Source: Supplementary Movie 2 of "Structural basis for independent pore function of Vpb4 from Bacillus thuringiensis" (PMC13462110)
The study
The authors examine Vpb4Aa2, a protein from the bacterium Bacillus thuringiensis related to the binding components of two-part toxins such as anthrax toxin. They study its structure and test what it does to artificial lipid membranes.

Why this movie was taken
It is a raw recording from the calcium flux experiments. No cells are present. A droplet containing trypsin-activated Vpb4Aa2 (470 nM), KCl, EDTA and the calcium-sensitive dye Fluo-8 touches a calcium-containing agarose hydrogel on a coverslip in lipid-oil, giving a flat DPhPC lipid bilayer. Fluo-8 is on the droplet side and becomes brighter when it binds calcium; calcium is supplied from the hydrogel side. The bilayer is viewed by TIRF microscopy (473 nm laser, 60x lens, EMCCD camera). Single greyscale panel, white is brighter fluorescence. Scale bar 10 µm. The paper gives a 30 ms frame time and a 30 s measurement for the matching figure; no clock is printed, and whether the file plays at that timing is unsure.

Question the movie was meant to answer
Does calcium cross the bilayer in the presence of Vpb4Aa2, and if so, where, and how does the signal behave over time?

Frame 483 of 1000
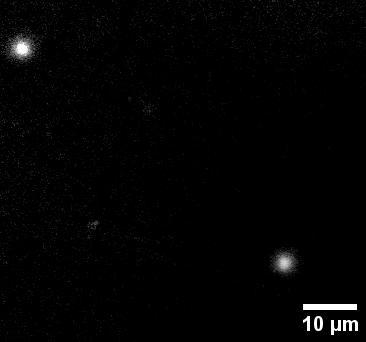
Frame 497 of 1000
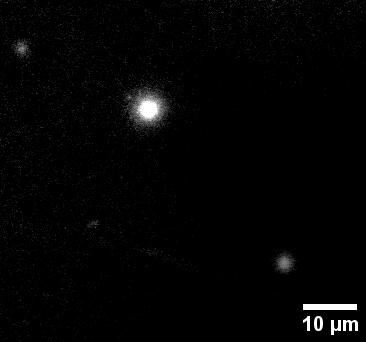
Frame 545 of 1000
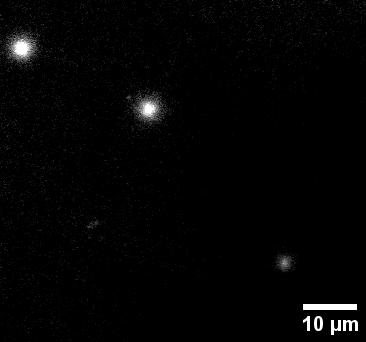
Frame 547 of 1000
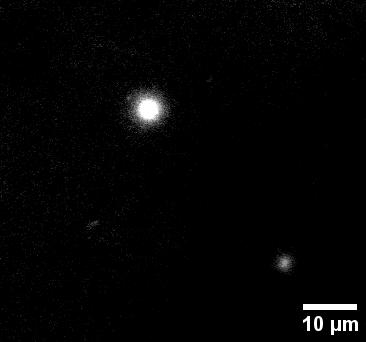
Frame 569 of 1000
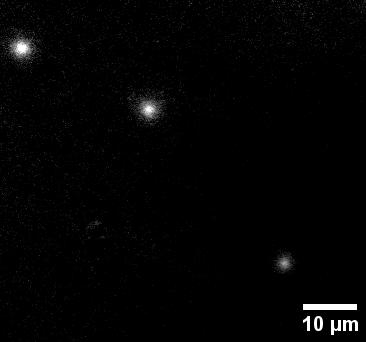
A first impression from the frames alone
A strong path vanishes within two frames and reopens at the same spot after about 0.4 s. The outer site goes from a saturated core at 545 to no visible signal at 547, stays absent to 559 and is saturated again at 569, while the middle and lower sites remain visible. This is one of the clearest examples of a reversible full closure. It favours a persistent assembly that gates over one-time membrane damage. The clipped background means residual weak flux cannot be excluded, and a lipid defect reopening at a weak point remains possible.

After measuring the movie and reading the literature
Calcium leak spot shuts off, reopens in place
One calcium leak in an artificial membrane drops below what this processed movie can show for about 0.4 seconds, once, and returns at the same spot; the paper's own figure already plots the dip, and without controls it cannot be told whether a protein pore or a gap in the lipid closed.

The key test of mechanism is missing. I found no imaging of a protein-free bilayer, unactivated protein or a mutant in the text, supplement or reviews, and the other movie is a structural animation. What follows is therefore secure as an observation and open as to cause.

The movie watches calcium leaking at three spots through an artificial membrane exposed to a Bacillus protein. The upper-left spot is lit almost throughout. Its core falls from 253 at frame 545 to 4 at frame 547 and stays between 0 and 4 through 559, while the other spots stay lit and the field does not dim. It is back at 561 and strong at 563; the reader's 569 is a second recovery. The gap is about 0.4 s. I saw every second frame only.

This is one long loss at this site. Of four low runs here, the other three last a single sampled frame. The spot returns 0.14 pixel from where it was, within the 0.18 pixel median scatter of windows without a closure. The other sites go dark more often and usually return in place (17 of 19 and 15 of 15 measurable runs within half a pixel), but a few of those shifts exceed the scatter, and the lower spot finally never returns.

Full closure is not proved. When dark, the spot sits in a hole darker than similar places, and faint pixels remain in two frames, so processing or coding may hide a weak leak. The published trace also bottoms out flat.

The closure argues against one-time, permanent damage. A protein pore that shuts or is blocked briefly is the likeliest account: this protein blocks and unblocks in steps in electrical recordings, as other beta-barrel channels do. Against this, brightness is graded over 7- to 29-fold without clear levels, unlike the even steps of Fig. 6c, and lipid alone can open and close on this time scale. A fixed position does not separate a pore from a pinned weak point.

The middle spot brightened as this one vanished. Twenty large drops show no average exchange, though the detrended correlation is weakly negative (p = 0.065), so a small link is not excluded.

The finding is not new. Fig. 5c-i plots this trace with the trough at about 16.4 to 16.8 s, matching the frames at 30 ms each. What remains is a description of an ordinary pore flicker that the authors plotted without comment.

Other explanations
1. A lipid defect, with or without protein at its edge, resealing and reopening at a pinned weak point, about 30%. For: graded brightness; protein-free membranes give channel-like events of a few ms to several 100 ms that its authors say cannot be told from protein by traces alone. Against: other lipids and conditions there; stable positions here; protein added. Untested, no control.
2. Incomplete closure, a weak sub-state under the display floor, about 30%; it overlaps with either mechanism. For: dark hole and residual pixels. Against: the published trace is flat at its minimum.
3. Splice, drift, focus or lamp flicker, under 3%: other sites and field do not dip.
4. Coupling with M, which rose by 71,485 units as U shut. Not supported: over 20 large U drops the mean M change is 2,071, inside the null of -8,916 to 9,298. Against my reading: the raw U-M correlation is -0.40 (circular-shift p = 0.29), and the detrended one is -0.11 (p = 0.065), so a weak link is not excluded; M rose in 13 of 20 drops.
5. Dye or calcium depletion, under 5% (inference, abrupt loss and return).

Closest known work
PMC13462110 (source, opened), the nearest: plots this same event and describes electrical block and unblock of the same protein. Left over: only the explicit description of the optical loss, its duration and its unmoved position.
PMC10706840 (opened): reversible closure of many beta-barrel channels; differs in being electrical, high voltage, mainly OmpF.
PMC3688814 (opened): channel-like events in protein-free membranes; differs in lipid and method, no imaging of place.
PMC4562663 (opened): optical calcium recording of single amyloid pores with closed and several open levels; differs in protein and membrane.
PMC10086847 (opened): TIRF and optical single-channel recording in droplet bilayers with perfringolysin O; same platform, passages read concern assembly.
PMC4868427 (number from memory, not in the open collection): not used as evidence.

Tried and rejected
U-M exchange (a check null; a check not significant but detrended p = 0.065). Unitary brightness levels: none clear, limited by clipping. Splices, duplicates, drift, flicker. Protein-free control in the other movie, supplement or reviews: none found. A strict residual limit was abandoned because the local background is pushed below its neighbours.

